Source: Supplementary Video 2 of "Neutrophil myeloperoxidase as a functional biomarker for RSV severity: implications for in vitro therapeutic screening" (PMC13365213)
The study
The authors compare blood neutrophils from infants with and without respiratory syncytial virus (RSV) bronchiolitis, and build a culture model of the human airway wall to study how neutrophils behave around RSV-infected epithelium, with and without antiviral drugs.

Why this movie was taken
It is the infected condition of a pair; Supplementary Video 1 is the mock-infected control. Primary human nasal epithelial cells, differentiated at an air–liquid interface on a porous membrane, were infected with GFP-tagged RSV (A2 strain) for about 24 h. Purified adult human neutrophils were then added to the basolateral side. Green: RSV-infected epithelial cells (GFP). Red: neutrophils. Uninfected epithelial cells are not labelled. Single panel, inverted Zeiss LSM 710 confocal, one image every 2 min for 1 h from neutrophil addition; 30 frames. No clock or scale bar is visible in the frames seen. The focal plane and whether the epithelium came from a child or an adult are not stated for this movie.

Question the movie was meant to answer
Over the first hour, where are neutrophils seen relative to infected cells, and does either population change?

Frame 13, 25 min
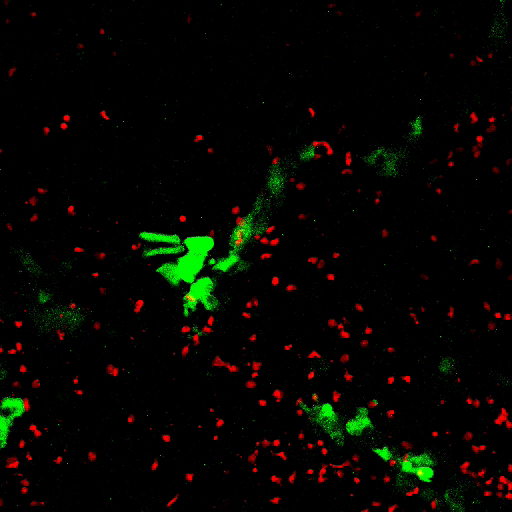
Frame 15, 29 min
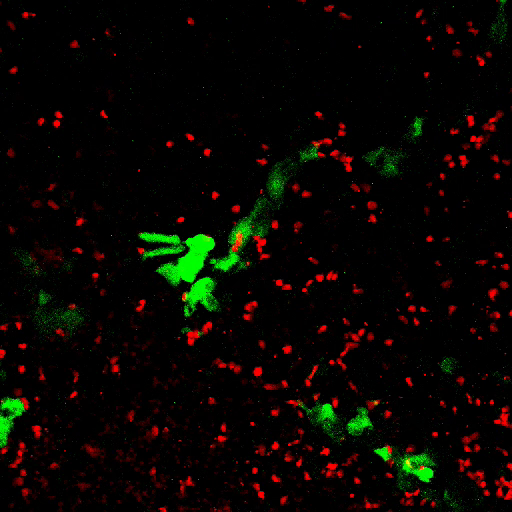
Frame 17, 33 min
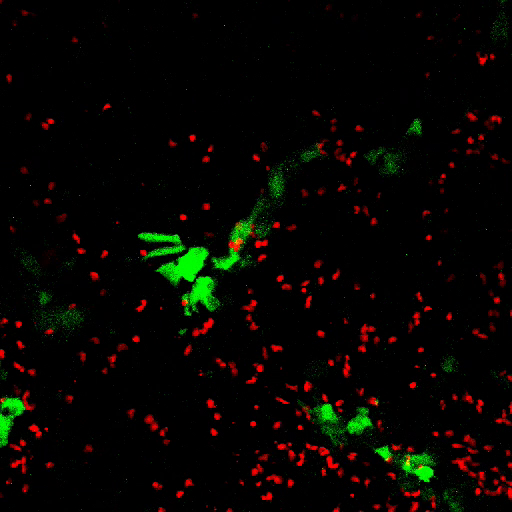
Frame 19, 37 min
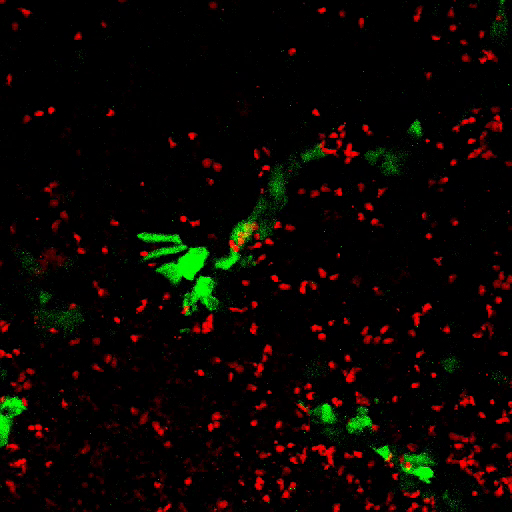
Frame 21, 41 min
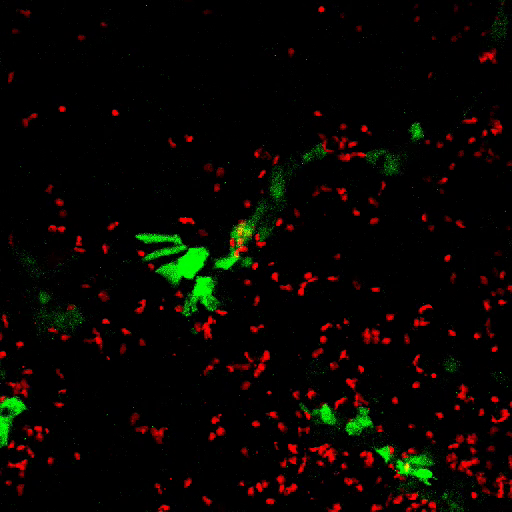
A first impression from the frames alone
One bright infected lobe vanishes within one 2-min interval while its neighbours keep their GFP. Seen: the lobe is saturated at 29 min, absent at 31 min and does not return through several focal cycles; a small bead beside it is lost or merges in the same interval. Only slight neutrophil signal touched it beforehand. Inference: abrupt extrusion or detachment, or membrane rupture releasing soluble GFP. Slow loss of expression or bleaching would not be this sudden and local. Sudden loss without a covering neutrophil raises the possibility of virus-driven extrusion, or of a neutrophil acting from another depth.

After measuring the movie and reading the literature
An infected airway cell vanishes within two minutes
In this film one bright, virus-infected patch of airway lining disappears between two images taken two minutes apart, a single loss that the authors themselves boxed in their figure; why it disappeared cannot be told from the film.

What cannot be settled comes first: with one plane, no death dye, no apical sample and no infected culture without neutrophils, this film cannot say how the cell was lost or whether a neutrophil caused it.

What is seen is solid, and it is one event in one infected movie. A bright rounded lobe at the top of the central infected cluster is present in frame 15 and absent in frame 16. Its core falls from 251 to 2.6 grey levels and the lobe does not re-form by frame 30. The image did not jump, and the bright body below kept its area and brightness. A scan of the whole film found no comparable loss: 395 px against 47 px for the next. Bleaching, drift, global refocusing and slow loss of expression do not explain it.

Two details modify the first reading. A small neutrophil-sized object touched the lobe's edge from about frame 12-13 and stayed after the loss, so the lobe was not untouched. Yet red density there was no higher than at other infected edges, and at least 5 of 10 other green patches were touched in 8-23 frames without abrupt loss. The lobe also enlarged beforehand, by 12-31% depending on threshold. That was the largest growth among ten regions at low thresholds, but at high thresholds two other patches grew more and survived. Enlargement is therefore weak evidence for rupture.

Mechanism is inference. Detachment or extrusion is my leading account (about 45%), ahead of rupture (25%) and movement out of plane (20%). Rupture has a precedent in pyroptotic macrophages; detachment fits published loss of epithelial cells in RSV cultures with neutrophils. From the figure's scale bar I estimate the lobe at 25-30 um across, so it may be more than one cell.

The source paper already shows the event. Fig 4E boxes this lobe at 0, 18 and 36 min, and its legend names the 'loss of GFP-positive cell'. The nearest earlier paper, PMC11334017, describes a GFP-expressing cell disappearing during neutrophil migration and reads it as loss of infected cells; I could not view its video, which may be the same recording. What remains is annotation: timing to one 2-min interval, a weakly specific enlargement and a neutrophil at the edge. This is a reported single event, not a new finding.

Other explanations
1. Lytic rupture releasing soluble GFP, about 25%. For: modest enlargement before the loss; in pyroptotic macrophages swelling accompanies rapid GFP loss starting 4-5 min after dye entry. Against: enlargement is not specific, since at high thresholds two other green patches grew more and survived. No halo stood clear of noise, which is weak because diffusion could clear it within 2 min. No death dye.
2. Intact lobe retracted or moved out of plane, about 20%. For: single plane, and the general image brightness cycles. Against: neighbours did not change at the same step, and no return in 15 frames. It is not excluded.
3. Engulfment or another unseen cause, about 10%.
Neutrophil as trigger of any of these: cannot tell. For: one red object on the edge for 3-4 frames beforehand. Against: red density was not raised there, and at least 5 of the 10 other green patches had red contact in 8-23 frames with no abrupt loss.
4. Bleaching, loss of expression, drift, splice or compression, under 3%: intact neighbours, sub-pixel shift, unique step size.

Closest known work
PMC11334017 (opened): nearest. Same kind of model, 24 h GFP-RSV, 1 h migration. Its Supplementary Video 1 is described as showing a GFP-expressing airway cell that 'disappears from the image, indicating loss of infected cells', with a mock video. I could not view that video; it may be the same recording (inference). Left as new here: only the timing to one 2-min interval, the weakly specific enlargement and the edge neutrophil.
PMC7406857 (opened): epithelial loss and LDH release with RSV, fewer GFP-positive cells after neutrophils; population level.
PMC7307165 (opened): lower GFP 1 h after neutrophils than without, and more detachment; population level.
PMC5928117 (abstract only): RSV epithelial damage with neutrophils.
PMC11852777 (opened): measles infectious centres detach en masse; different virus.
PMC5682879 (opened): swelling and fast GFP loss in macrophages; mechanism precedent only.

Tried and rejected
Drift, splice and focus jump: none in registration. Bleaching: neighbours keep GFP. Other abrupt losses: none above 47 px. GFP halo: 0-8 px bin 2.66 in frame 16, against about 1.0 before, but other bins reach 2.0 in other frames, so not interpretable. Neutrophil crowding at the lobe: not above other edges. Swelling as a specific precursor: failed at thresholds 200 and 245. Automatic contact count: unreliable on the brightest patches, where it scores contact at frames 1-2 before neutrophils are present; I used only the 5 patches with first contact at frame 5 or later and at least 8 contact frames. Mock and ciliary movies cannot test the event.

